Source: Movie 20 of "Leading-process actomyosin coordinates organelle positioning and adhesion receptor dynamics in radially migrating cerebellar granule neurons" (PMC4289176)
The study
The authors film cultured cerebellar granule neurons from 7-day-old mice to ask what myosin II motors and F-actin do in organelle positioning and cell-cell adhesion during migration along glial fibers. They use drugs that act on myosin II or actin filaments.

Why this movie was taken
It belongs to the tests on stationary (non-migrating) neurons, which look at organelle motility apart from movement of the whole cell. Green is Arl13b-Venus, marking the primary cilium; red is H2B-mCherry, marking the nucleus. Left panel: before treatment. Right panel: after 60 min in 5 µM jasplakinolide, which hyperstabilizes actin filaments. It is not stated whether both panels show the same cell. Spinning disk confocal; frames nominally 15 s apart, about 5 min per panel. Each panel has its own clock (hours:minutes:seconds) starting at zero, so the right clock does not show time since drug addition. Scale bar 10 µm.

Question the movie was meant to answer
How does the position of the primary cilium change over about 5 min in each condition, and do the two conditions differ?

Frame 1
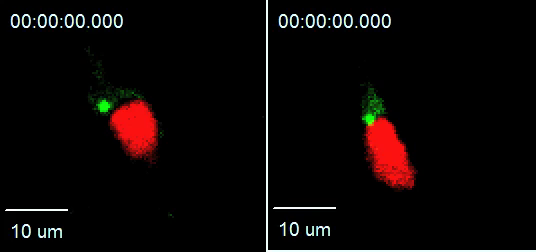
Each panel holds one cerebellar granule neuron that is not migrating, so any movement of its primary cilium can be judged apart from travel of the whole cell. Arl13b, a small GTPase of the ciliary membrane, concentrates in the cilium, while H2B marks chromatin and so the nucleus. The cilium grows from the mother centriole, so its base should also report roughly where the centrosome sits. In migrating granule neurons, other work places the centrosome ahead of the nucleus, where microtubules and actomyosin in the proximal leading process are thought to help position it. Jasplakinolide blocks filament disassembly, so the treated panel asks whether the cilium's motility needs actin turnover.

Before treatment, the cilium is a compact spot about 2 µm across, roughly a micrometre off one shoulder of an ovoid nucleus. Weaker Arl13b-Venus, probably in other membranes or cytoplasm, outlines the soma and a thin process extending from the cilium's side. After 60 min in drug, the cilium touches the tip of a longer, narrower nucleus, beneath a cap of diffuse Arl13b-Venus. Both cilia therefore begin beside the nucleus, on the side of the visible cytoplasm. The different nuclear shapes may simply reflect different cells, and one frame says nothing yet about motility.

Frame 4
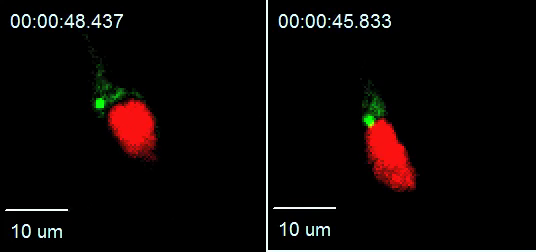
Before treatment, the primary cilium shifts slightly within the soma. Over 48 s it moves about 0.8 µm outward and toward the base of the process, mostly in the last 16 s. The nucleus drifts about 0.4 µm in a similar direction, so only about 0.4 µm is motion of the cilium relative to the nucleus. Weak Arl13b-Venus also brightens between cilium, nucleus and process, perhaps because membranes or cytoplasm redistribute there or move into the focal plane. The step could reflect a changing balance of microtubule and actomyosin forces on the centrosome, but tilting of the cilium about a fixed base would look similar.

In jasplakinolide, the cilium stays against the nuclear tip. Cilium and nucleus shift together by about a quarter of a micrometre toward the cell body, mostly in the first 15 s, and move only about 0.1 µm relative to each other, so this is probably drift of the whole cell rather than ciliary motility. The difference from the untreated cell fits motility needing actin turnover, but one small step does not establish it, and a quiet spell could look the same.

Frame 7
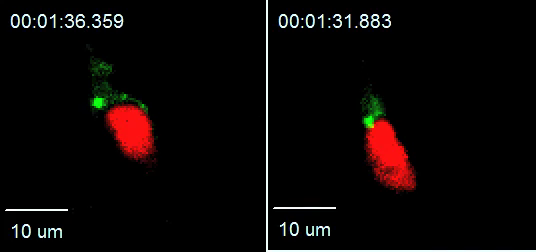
Before treatment, the primary cilium has almost paused. It creeps only about 0.3 µm farther outward over these 48 s, in increments close to the measuring error, so its earlier outward shift was a brief step it has kept, not the start of fast, steady travel. The rest of the cell stays active. The edge of the nucleus facing the cytoplasm flattens and draws back by nearly 1 µm, mostly in the last 16 s, as the nucleus narrows and its long axis begins to swing toward the cilium; the thin perinuclear rim of Arl13b-Venus settles with it. The process also develops a diffuse, broader patch about 6 µm from the cilium, perhaps a local swelling or membrane moving into focus. The nucleus can therefore change shape or tilt without visibly dragging the cilium, suggesting loose coupling or separate anchoring of the centrosome.

In jasplakinolide, cilium and nucleus again barely move. Because the untreated cilium was almost as still here, this interval does not separate the two conditions; the clearer contrast is in the nucleus and process.

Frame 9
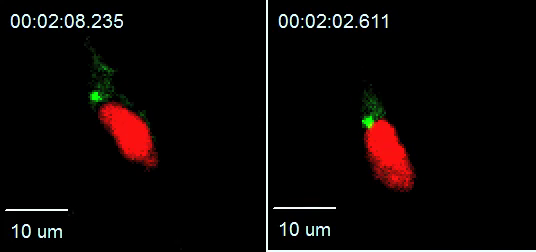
Before treatment, the primary cilium moves again, so its motility is intermittent. After its pause it travels about 1.1 µm farther outward and toward the process in 32 s, faster in the second half (about 0.7 µm in 16 s).

This time the nucleus changes too. It becomes longer and narrower, its near tip extending about 1 µm toward the cilium and its far tip about 1.5 µm the other way. The near tip more than keeps up with the cilium: the gap between them falls from about 1.5 to about 1 µm. That weakens my earlier suggestion of loose coupling: forces on the centrosome may also pull on the nucleus, or contraction of the surrounding cortex may reshape the soma. Because the far end also grows and brightens, and the nucleus's long axis turns by several degrees, rotation or tilt into the focal plane is another explanation. The patch in the process narrows to a side-pointing projection at about the same place, so it may be a small bulge or branch.

In jasplakinolide, the cilium stays within about 0.2 µm at the nuclear tip, and the nucleus barely changes. A second untreated step strengthens the contrast, consistent with actin turnover supporting motility, though still only one recording per condition.

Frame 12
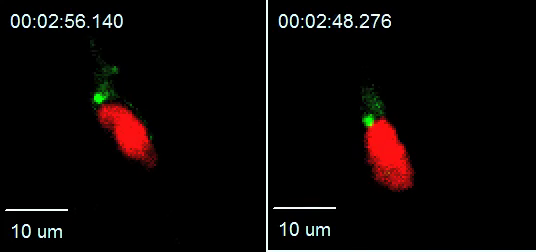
Before treatment, the primary cilium reverses: after about 0.3 µm of further outward shift, it moves about 0.7 µm back toward the cell body within 16 s, then nearly holds. The nucleus changes in the same 16 s. Having stretched to its longest, it shortens by nearly 1.5 µm, mostly as its far end fades from view, while the near tip dips back by about 0.3 µm. Cilium and nuclear tip therefore retreat together, and the gap narrows to about half a micrometre only afterward. A back-and-forth path suits a centrosome held between opposing pulls, perhaps dynein on microtubules and actomyosin in the cortex and process, with the nucleus feeling some of the same forces. But total H2B signal drops by about a seventh in that step, so rotation of the nucleus or a focus change probably contributes; other work on granule cells reports kinesin-1-driven nuclear rotation (PMC11310688).

The nucleus gains a waist on one flank, its cilium-facing lobe dimming beside a bright main body. Local squeezing could do this, as could tilt out of focus. The Arl13b-Venus projection on the process persists in the same place, supporting a small bulge or branch.

In jasplakinolide, the cilium again strays no more than about 0.3 µm at the nuclear tip. Stabilized actin could be holding it there, but a quieter cell could look the same.

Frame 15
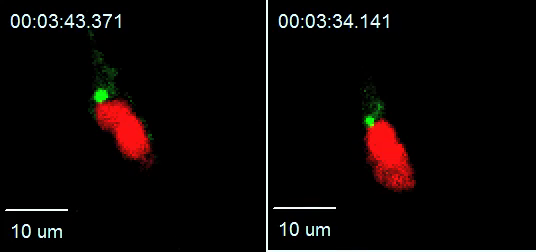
Before treatment, the nucleus closes on a nearly stationary cilium. The cilium holds within about 0.2 µm for the first 32 s, while the near nuclear lobe advances about half a micrometre and meets it. Only then does the cilium shift about 0.4 µm outward again. So the gap closes here mainly through nuclear movement, and the cilium's step comes afterward. The nucleus could be pushing the cilium, or both could be answering the same pull; the sequence alone cannot decide.

The waist, now indented on both sides, persists as the near lobe broadens and brightens and the far tip dims. Chromatin may be squeezed forward through a local constriction, perhaps by cortical actomyosin, but nuclear tilt would look similar. The cilium's spot also enlarges and brightens as it makes its step, so a focus change may contribute.

In jasplakinolide, cilium and nucleus again barely move. The diffuse Arl13b-Venus ahead of them thins, but it has been fading gradually since early in the recording and the cilium's own signal has begun to fade too, so bleaching or slow focal drift is the likelier explanation than membrane moving away.

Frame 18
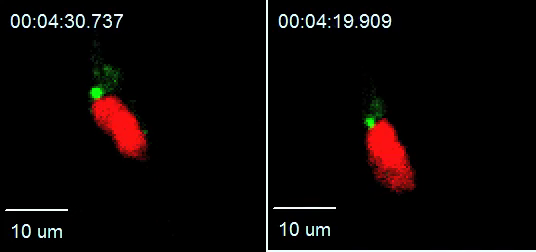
Before treatment, the cilium and nucleus now advance together, so the nucleus travels as well as changing shape. The cilium first slips about 0.4 µm sideways and slightly back, nearly pauses, then moves about 0.7 µm outward in the last 16 s. The near lobe of the nucleus advances about as far in that final step and stays against it, so little of the step is the cilium's own motion. Over the whole interval the rear edge of the nucleus follows by about three quarters of a micrometre, nearly as far as the front, while the waist becomes shallower and the lobes more even. This would fit a shared pull on centrosome and nucleus, or rear contraction pushing both; a rolling soma remains possible. Arl13b-Venus in the process separates into a thin strand above the cilium and a diffuse lobe beside it, favouring a bulge or branch.

In jasplakinolide, the cilium stays within about 0.2 µm and the nucleus barely changes. The missing motion thus includes nuclear movement as well as ciliary repositioning, as expected if actin turnover supports both, though cell-to-cell differences could explain it.

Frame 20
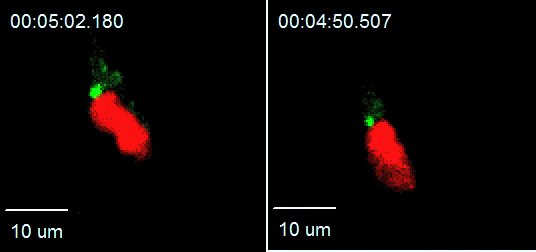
Before treatment, the primary cilium pauses again, moving only about 0.2 µm in 31 s while the nucleus keeps deforming beside it. The near nuclear lobe broadens and its tip advances about 0.7 µm alongside the cilium, and the far lobe swings sideways by about half a micrometre, mainly in the first half. A sharper notch forms on one flank, so the waist's earlier shallowing was temporary. Uneven cortical or microtubule forces could bend the nucleus this way, as could rolling. The cilium's spot changes from round to oblique, pointing toward the process, so tilt probably contributes to some of the small displacements.

In jasplakinolide, the cilium again moves no more than about 0.2 µm. Its spot looks smaller and dimmer, and H2B also fades in the half of the nucleus away from the cilium while the outer outline stays put, so bleaching, focal drift or a slight tilt is likelier than a change in the cilium itself. Over about five minutes, the untreated cilium alternates pauses with steps and one reversal, while the treated cilium stays at the nuclear tip. This supports a need for dynamic actin, but does not identify the motor, and one recording per condition cannot exclude cell-to-cell variation.

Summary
In a stationary granule neuron, the primary cilium, and probably the centrosome beneath it, is repositioned in short steps on the process side of a nucleus that also moves and deforms. Before treatment, the Arl13b-labelled cilium steps outward by 0:48, nearly pauses until 1:36, advances about 1.1 µm by 2:08, then reverses by about 0.7 µm between 2:24 and 2:40. The H2B-labelled nucleus begins to narrow and turn by 1:36, is longest near 2:24, shortens as the cilium reverses, has a clear waist by 2:56, and has closed on the cilium by about 3:12. Cilium and nucleus advance together by 4:30, and by 5:02 the nucleus is bilobed and touching the cilium. Such motion suits opposing microtubule and actomyosin forces shared by both organelles, although this movie labels neither, and tilt, rotation or rolling probably contributes to some changes.

After 60 min in jasplakinolide, the cilium remains at the tip of a nucleus that keeps nearly the same outline to 4:50, though both labels fade. Blocking actin turnover probably stiffens or locks the system that moves both organelles.

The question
The untreated cilium ends about 2.7 µm from its start, mostly toward the process, after pauses and a reversal; its summed path is about 5.6 µm. The nucleus ends about 2.6 µm from its start in a different direction, so the cilium's net change relative to the nuclear centre is about 2 µm. The treated cilium creeps by only about 0.4 µm, slightly toward the cell body, and stays against the nucleus; its summed path of about 2 µm is mostly small jitter. Left-panel frames at 0:00, 1:36, 2:56 and 5:02, compared with right-panel frames at 0:00 and 4:50, show this best.

The movie answers the question partly. The difference is clear in these two recordings and fits a need for actin turnover. A stationary neuron in the study's separate control movie has a similar ciliary path, about 5.5 µm in five minutes, so the untreated cell here is not unusually restless. However, some untreated displacement is shared with the nucleus, this movie has one recording per condition and no vehicle control of its own, and the cells may differ. It does not test myosin II directly.

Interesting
1. The untreated nucleus becomes bilobed without sustained migration. Actomyosin may squeeze it locally, or microtubule motors may pull or turn it; other work on granule cells reports kinesin-1-driven nuclear rotation (PMC11310688). The change of outline is clear; true constriction is only moderately likely because tilt could mimic it, and H2B signal dips as the nucleus shortens. Fast z-stacks with a lamin and a myosin II marker would test this.

2. The nucleus closes the gap on the cilium between about 1:36 and 3:12, after the cilium's first outward step, resembling a small version of the centrosome-first nuclear movement described in migrating neurons (PMC5331215). The approach is clear, but coupling is uncertain from one sequence, and part of the closing comes from the cilium's reversal. Tracking many cells in three dimensions, with and without disrupted LINC complexes, which link nucleus to cytoskeleton, could test it.

3. The treated nucleus is nearly as still as the cilium. I am fairly sure of this stillness, which suggests that the drug immobilizes large organelles together. Whether smaller membranes stay mobile is unresolved: diffuse Arl13b-Venus ahead of the nucleus falls by more than half, but the cilium and the rear of the nucleus fade too, so bleaching or slow focal drift is the likelier cause. Drug washout, a viability marker, and vesicle and centrosome tracking in the same cell before and after treatment would help.

